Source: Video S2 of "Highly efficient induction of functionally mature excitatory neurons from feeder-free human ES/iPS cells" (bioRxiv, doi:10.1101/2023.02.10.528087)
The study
The authors develop a method for turning human ES/iPS cells, grown without feeder cells, into cortical excitatory neurons in a flat culture. Cells are induced for 15 days, dissociated into single cells, and replated on Poly-L-Lysine/Laminin in a neuronal maturation medium. The authors then examine their markers, electrical activity and response to toxic agents.

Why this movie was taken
It is one of four calcium recordings made at different ages of the culture (15+7, 15+21, 15+36 and 15+94 days). The file name gives this one as day 15+21, that is, 21 days after replating. The cells are loaded with the calcium dye Fluo-8 (shown in grey, brighter when calcium rises), filmed through a GFP filter on a widefield microscope. No drug is mentioned for this movie. The cell line is not stated for it; the main line in the paper is the healthy-control iPS line 201B7. Single panel, 161 frames; the methods give one frame every 750 ms for 2 min. No scale is given.

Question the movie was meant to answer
At this age, does calcium change in the cells over time, in which cells, and how do the changes in different cells relate to each other in time?

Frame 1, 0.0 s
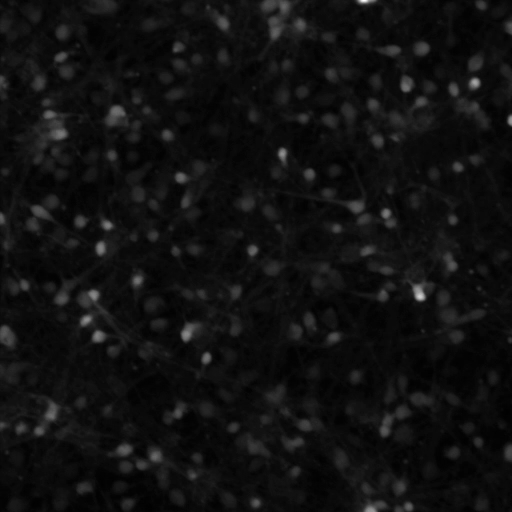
The culture is a flat network of human stem-cell-derived cortical cells, three weeks after they were replated as single cells on Poly-L-Lysine/Laminin. Since then the cells have regrown processes: many rounded or teardrop-shaped somata lie scattered or in small clumps, and some extend a tapering neurite that joins a faint mesh running between cells. Neuronal form is therefore established, but Fluo-8 fills any cell type, so some of the larger, dim cells could be progenitors or glia.

In neurons generally, action potentials open voltage-gated calcium channels, and glutamate receptors may add to the entry; soma calcium jumps within a fraction of a second, then falls over seconds as pumps and exchangers clear it. At one frame per 750 ms, single spikes will not be resolved, but bursts should appear as transients. Isolated transients would suggest independent excitability; simultaneous ones across many cells would point to synaptic coupling, though without a blocker they would not prove it.

At this moment most somata hold a dim signal and a minority are much brighter. One frame cannot separate active cells from those with more dye, a compact soma, a better focal position or poor calcium control, so this is best taken as the baseline, with no shared network event evident.

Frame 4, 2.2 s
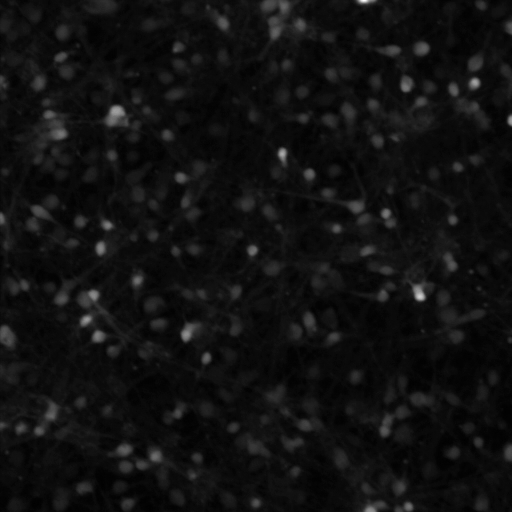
A few cells now change calcium on their own while most of the culture stays flat. In a touching pair of somata beside the clump near one edge of the network, the lower soma gains about 45% in one frame, and the upper cap-like one climbs over three frames to about 1.5 times its starting level at 2.2 s. A thin process leaving the pair becomes easier to see at the same time. Since the lower soma leads, both cells probably take part, although widefield light from one still spills onto the other. A fast rise that is then held, shared by soma and neurite, fits a burst of spikes opening voltage-gated channels, though store release is possible. A teardrop soma between the pair and the neuron with the long neurite rises by a fifth over the same frames.

Meanwhile, a small bright soma lower in the network loses about an eighth of its signal and one in the neighbouring clump fades slightly. Stable neighbours argue against bleaching, so these cells are probably clearing calcium after earlier activity. The first frame was therefore not a pure resting baseline. These opposite, local changes indicate individual excitability, with no network-wide event so far.

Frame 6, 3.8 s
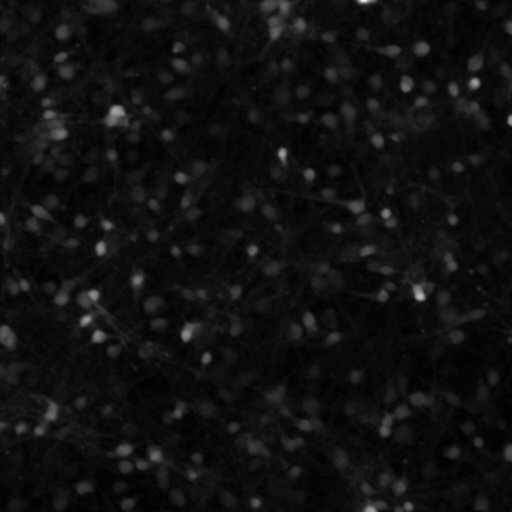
A few more cells raise calcium, but sparsely. One previously dim soma, on the side of the bright pair toward the centre of the culture, is flat through 3.0 s and then clearly brighter at 3.8 s, while its immediate neighbour barely changes. At least two distant somata also brighten by 3.8 s. Abrupt rises confined to single cell bodies again fit brief spike bursts opening voltage-gated channels, although store release remains possible.

These cells are far apart and the somata between them stay quiet, so calcium is not spreading from cell to cell as a visible wave. Their near coincidence could be chance, or long neurites could link a small subset; one 750 ms sample cannot order them, and repeated co-activation would be needed to tell.

The bright pair has not begun to recover: both somata sit on a plateau at or slightly above their 2.2 s level. Entry and clearance are therefore roughly balanced, probably because the cells keep firing, although a dye near saturation would also flatten the top. Most cells remain flat, so there is still no network-wide event.

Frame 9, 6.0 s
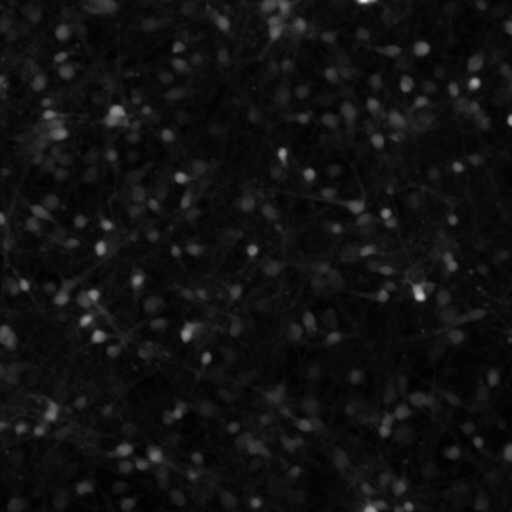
Different cells keep taking turns, so activity remains sparse and staggered. A soma near one edge of the culture jumps by more than half at 4.5 s, in the same frame as a tapered neuron on the way from that edge to the centre, whose rise goes on to 6.0 s. By 5.2 s a broad, faint soma has lit up above the neuron with the long neurite, together with distant somata on the other side of the central area; it had been dimming since the start, so this may be a repeat. It is still raised at 6.0 s. Calcium thus enters the cytosol within one to three frames, as expected of spike bursts, although the broad soma could be a progenitor or glial cell releasing stored calcium.

Other cells are recovering: an oval soma and a tapered one near the broad cell dim, and the bright pair, flat until now, starts to fall, probably as pumps and exchangers remove calcium. The long-neurite neuron itself stays level.

The near-shared onsets at 4.5 and 5.2 s hint at a linked subset but could be chance. Most cells between them stay flat, so there is no wave or network-wide burst.

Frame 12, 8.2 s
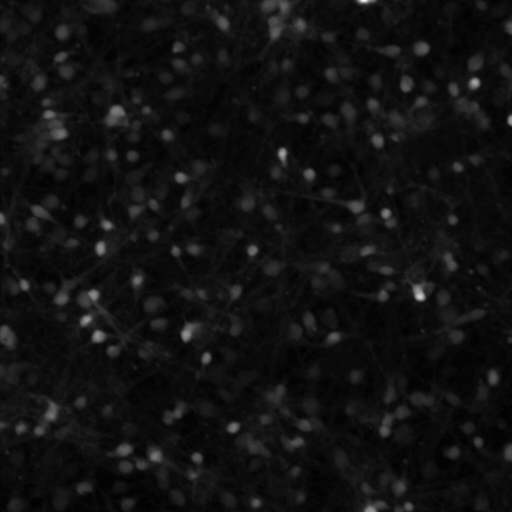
Another set of cells takes its turn, this time including a loose group in the lower central part of the culture. One round soma there climbs over successive frames, clearly by 6.8 s and strongly by 7.5 to 8.2 s, to about twice its starting level. This slower rise suggests continued firing that keeps adding calcium, or release from stores, rather than a single brief burst. A soma to one side of it and parts of two small clumps on the other side also brighten around 7 to 7.5 s, while cells between them barely change. Shared synaptic input to a few neurons could explain this grouping, but so could chance. Isolated somata elsewhere rise as well: the right-hand of two matched round cells below the bright pair nearly triples within one frame at 6.8 s while the left-hand one stays flat, which argues against one spreading source.

The broad soma that lit up at 5.2 s has lost about half its rise by 8.2 s, and several scattered cells also dim. Clearance by pumps and exchangers fits this, but does not settle whether it is a neuron. The bright pair is now recovering too, having lost about three quarters of its rise in 4.5 s, so its earlier plateau was not slow clearance. Most somata remain flat, with no network-wide burst.

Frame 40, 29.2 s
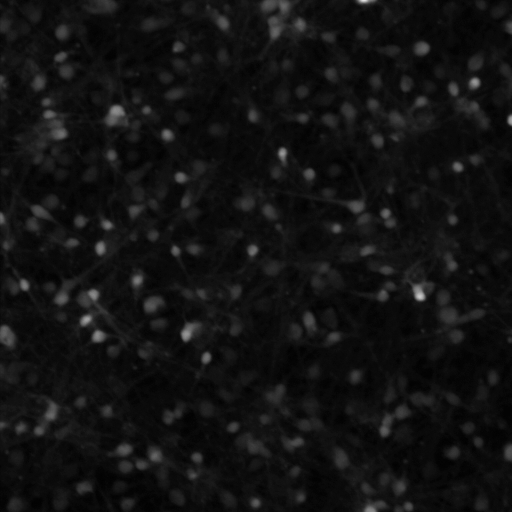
Some cells now prove to be rhythmic, each on its own clock. The bright pair falls and rises again at about 9, 17 and 25 s, both somata turning up within a frame of each other, and it is falling once more at 29.2 s. The tapered neuron between the centre and one edge peaks near 14 s, is low at 21.0 s, peaks higher around 23.2 s and falls again. Repeated steep rises with falls over several seconds fit recurrent spike bursts, as in a pacemaker neuron or one driven by a small circuit; stores could contribute. The touching pair may be coupled, or share input.

Other cells fire singly. A faint oval soma with a thin process, between the pair and the left-hand cluster of bright somata, more than triples at 16 to 18 s and takes over 10 s to clear, the largest rise here. An isolated soma rises at about 26 s, and a broad, notched one steps up from 27.8 s and is still climbing at 29.2 s. The round lower-central soma that climbed at 7.5 to 8.2 s has lost most of its rise. These staggered onsets show no common rhythm, travelling front or network-wide burst.

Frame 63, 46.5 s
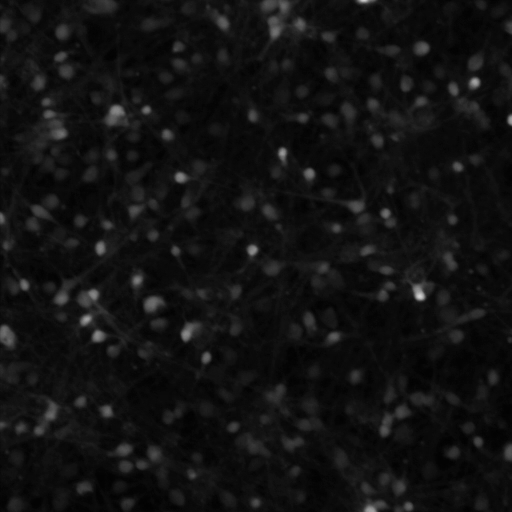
Individual neurons fire repeatedly, but not as one network. The tapered neuron left of centre rises near 32 s, again at 39.8 s, fades by 43.5 to 44.2 s, then rises by 45.8 s, and the neurite at its tapered end is easier to see during these rises. Peaks 7 to 9 s apart, in soma and process, fit successive spike bursts with partial clearance between them. A round soma nearer the centre rises more often, at 39.0, about 42 and 45.8 s. Two of its onsets fall within a frame of the tapered neuron's and one does not, as expected of two cells cycling at different rates; shared input is possible but lockstep coupling is not supported.

The broad, notched soma behaves differently: it climbs for 13 s to nearly three times its earlier level at about 41 s and is still close to that at 46.5 s. So slow a rise suggests store release or long depolarization rather than one burst. The bright pair keeps cycling, and the small soma beside it has stepped up twice, near 32 and 45 s, with little clearance between. Another broad soma, raised at 29.2 s, has faded again. Most cells change little: no network-wide burst appears.

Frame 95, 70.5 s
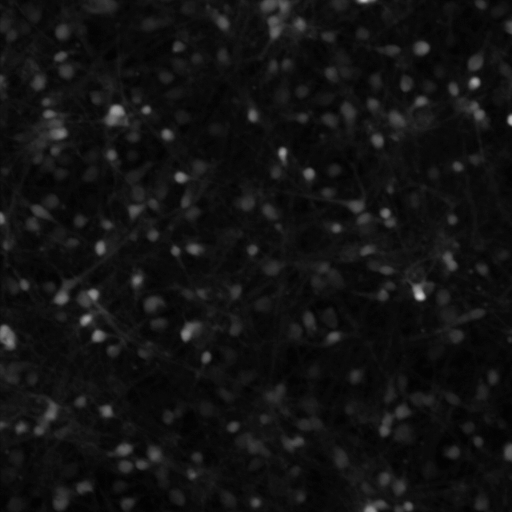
Individual cells keep raising calcium on separate schedules, so the culture still behaves as many independent units. An oval soma between the tapered neuron and the round one nearer the centre was faint at 46.5 s. It climbs from 59 s to over three times that level near 63 s and has lost roughly half of the rise by 70.5 s, fitting a spike burst followed by pumping and exchange. The tapered neuron peaks at about 57 s and again around 67 s, as the oval cell is already recovering and the round cell is fading. Its bursts therefore go on at intervals of 7 to 10 s, which looks like an internal rhythm and weakens the idea that shared input drives the tapered and round cells.

Elsewhere, a soma near the far edge, flat until 64.5 s, doubles in one frame at 65.2 s with its thin process, supporting a neuronal identity. The matched round cells below the bright pair fire apart, the right-hand one near 55 s and the left-hand one at 57 and 69 s. The notched soma has lost about 70% of its rise, so its slow elevation is largely reversible. Losses balance gains, which argues against bleaching or global calcium overload. No wave or network-wide burst appears, although weak local synapses remain possible.

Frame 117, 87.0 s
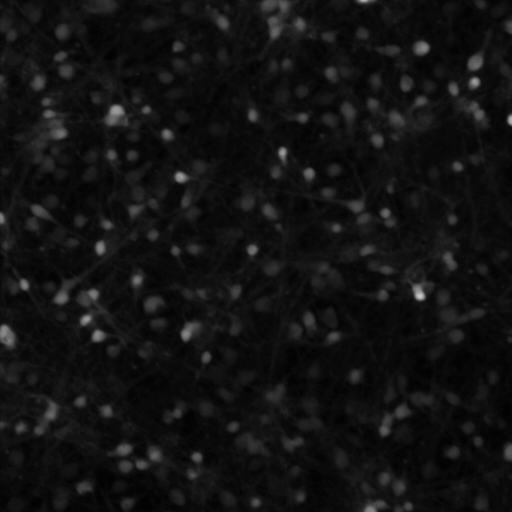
Single cells still raise calcium on their own schedules, even beside a neighbour that does not respond. Below the bright pair, the right-hand of the two matched round somata is faint through 78.8 s, triples in one frame at 79.5 s and, after a smaller second rise, has fallen only partly by 87.0 s. The left-hand one, raised since about 70 s, goes on declining through that jump and steps up only at 86.2 s. Fast rises with slow falls fit brief spike bursts followed by clearance, and there is no sign of calcium passing directly between these neighbours.

By about 81.0 s the tapered neuron to their right and a teardrop soma near the culture edge show their thin neurites more clearly. Calcium entry along the processes during firing would explain this and supports a neuronal identity. Their similar timing could reflect shared input or chance. From about 80 s the tapered neuron's troughs become shallower and it stays high, as if its separate bursts were merging into sustained firing.

The oval soma that peaked near 63 s is dim again by 78.8 s, completing a reversible transient, whereas the round soma nearer the centre, which keeps rising every few seconds, is brighter at 87.0 s than at 70.5 s. Other somata have faded. Most cells change little, so there is still no network-wide burst.

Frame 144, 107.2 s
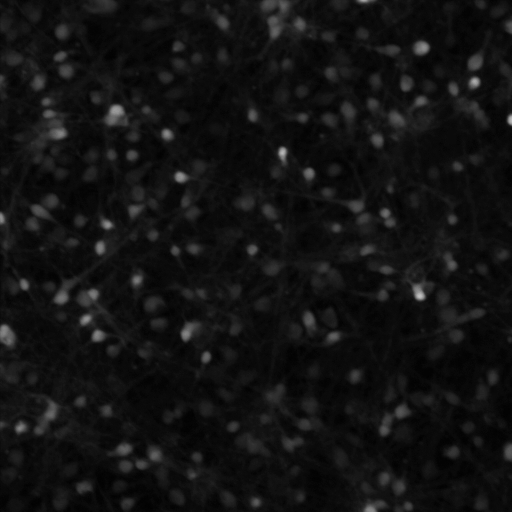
The two matched round cells below the bright pair keep separate schedules. The right-hand one, active since 79.5 s, rises again near 88 and 96 s and over about 102 to 104 s, and is still raised at 107.2 s. The left-hand one rises at about 93 s and then falls to its lowest level since the 60s. The right cell's last rise thus comes while its neighbour is still emptying, which fits separate firing and makes tight coupling between them unlikely.

A small soma below them steps up at about 94 s, dips briefly and then climbs to nearly twice its former level, suggesting renewed firing that outpaces clearance. A teardrop neuron between the tapered cell and the long-neurite neuron, which had cycled about every 6 s, instead rises to a plateau from about 89 s and only starts to decline near 100 s. Two cells have now changed from separate cycles to sustained high calcium, perhaps by firing more continuously. Faint somata near the culture edges emerge at 94 and 104 s; they could be neurons, progenitors or glia.

Elsewhere, the edge teardrop cell and its process have dimmed since 87.0 s, as have several clumped somata, completing reversible rises. The bright pair is not simply high: it still falls and recovers about every 8 s. Most cells change little, and no network-wide burst appears.

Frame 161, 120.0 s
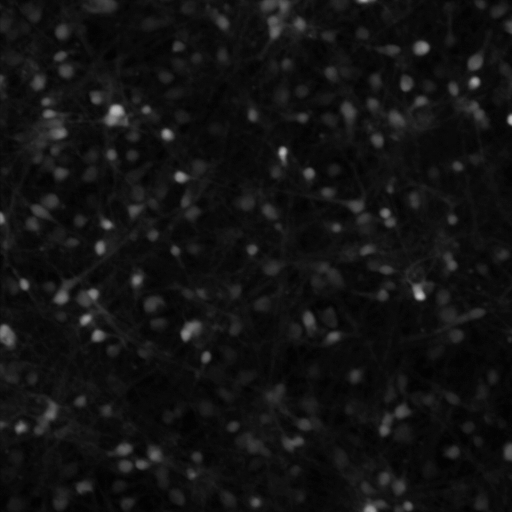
The culture ends the recording as it began, with individually excitable cells and no shared rhythm. The clearest event is near one edge: a very faint soma with a long straight process roughly triples at 110 to 111 s, the process lighting along its length within the same frame, then loses most of the rise by 120.0 s. Calcium in soma and neurite together is what a spike burst in a neuron would give.

In the two matched round somata below the bright pair, the roles swap: the left-hand cell jumps at about 109.5 s and again near 117 s, while the right-hand one, still raised at 107.2 s, decays until the last frame, when it starts to rise again. These out-of-step, reversible rises, probably separate spike bursts, further weaken tight coupling.

The round soma nearer the centre brightens at about 109 and 112.5 s and then declines, while the oval soma beside it only fades. A dim soma below the left-edge clump nearly doubles by 115 s and remains raised. The bright pair completes another cycle and rises again.

Over two minutes nearly half the somata show at least one abrupt rise and some cycle throughout, yet their onsets coincide no more than chance predicts. Activity is recurrent and asynchronous; weak synapses remain possible, since absent synchrony does not exclude them.

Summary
This culture is a flat network of stem-cell-derived cortical cells with rounded or teardrop somata and thin neurites. Individual cells raise cytosolic calcium at different times. In neurons, spikes open voltage-gated channels and pumps and exchangers then clear the calcium. Many transients here fit that sequence, with a rise within one to three frames and a fall over seconds. Spikes were not measured: in other cultured neurons, strong calcium signals often come from spikes riding on plateau depolarizations [PMC11452489], and in differentiating human midbrain stem cells, depleting stores or removing external calcium reduces the fraction of cells with transients [PMC5671755].

Several cells are rhythmic. A touching pair of bright somata cycles about every 8 s for the whole recording. A tapered neuron peaks every 7 to 10 s until about 80 s, and a teardrop neuron about every 6 s until about 85 s; both then stay high. Other cells fire singly: an oval soma at 16 to 18 s, another at 63 s, and a faint soma with its long process at 110 s. One large notched soma steps up near 28 s, peaks around 41 s, declines almost to its starting level by about 110 s, then rises a little again. Mean signal rises about 8% in the first 10 s, in cell-free gaps as well, then stays within about 5%.

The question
Yes, calcium changes over time. About 44% of some 330 detected somata show at least one abrupt rise, sometimes with their neurites, and about a third show two or more. Yet only about five cells, 1 to 2%, switch on in any one frame, and never more than 12, no more than when each cell's timing is shuffled. Near-coincident rises (5.2, 7.5 and 45.8 s) therefore need no shared input, though touching cells such as the bright pair may be linked. The same comparison finds network bursts readily in the 15+94 culture, where the whole field brightens together roughly every 9 s. None occurs here.

The movie answers the question well for large events. Weak or local correlations are blurred by light spilling between neighbours, 750 ms sampling hides fast ordering, and Fluo-8 does not identify cell type. Missing network bursts do not exclude synapses, and one field per age cannot establish maturation.

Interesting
1. Neighbouring cells keep different rhythms; one lower-central soma peaks every 10.4 s with only about 9% variation. Intrinsic pacemaking is a good guess, since chance network input would be less regular, but a store-driven oscillator is possible. Test with glutamate and GABA receptor blockers, then tetrodotoxin, then thapsigargin.

2. The notched soma holds raised calcium for over a minute. It could be a progenitor or glial cell releasing stores, or a neuron in prolonged depolarization. Before that rise it ripples every 6 s, far more strongly than the nearby background, so the ripples are probably its own. The soma below ripples less regularly, and distant cells match as well, so coupling is not supported. Test with tetrodotoxin and thapsigargin, and stain the same cell for MAP2, SOX2 and GFAP.

3. The tapered and teardrop neurons change from separate cycles to sustained high calcium. They could be firing more continuously, losing calcium control, or saturating the dye. The change is clear, but the cause is not. Test with patch recording, a lower-affinity dye and a viability dye.

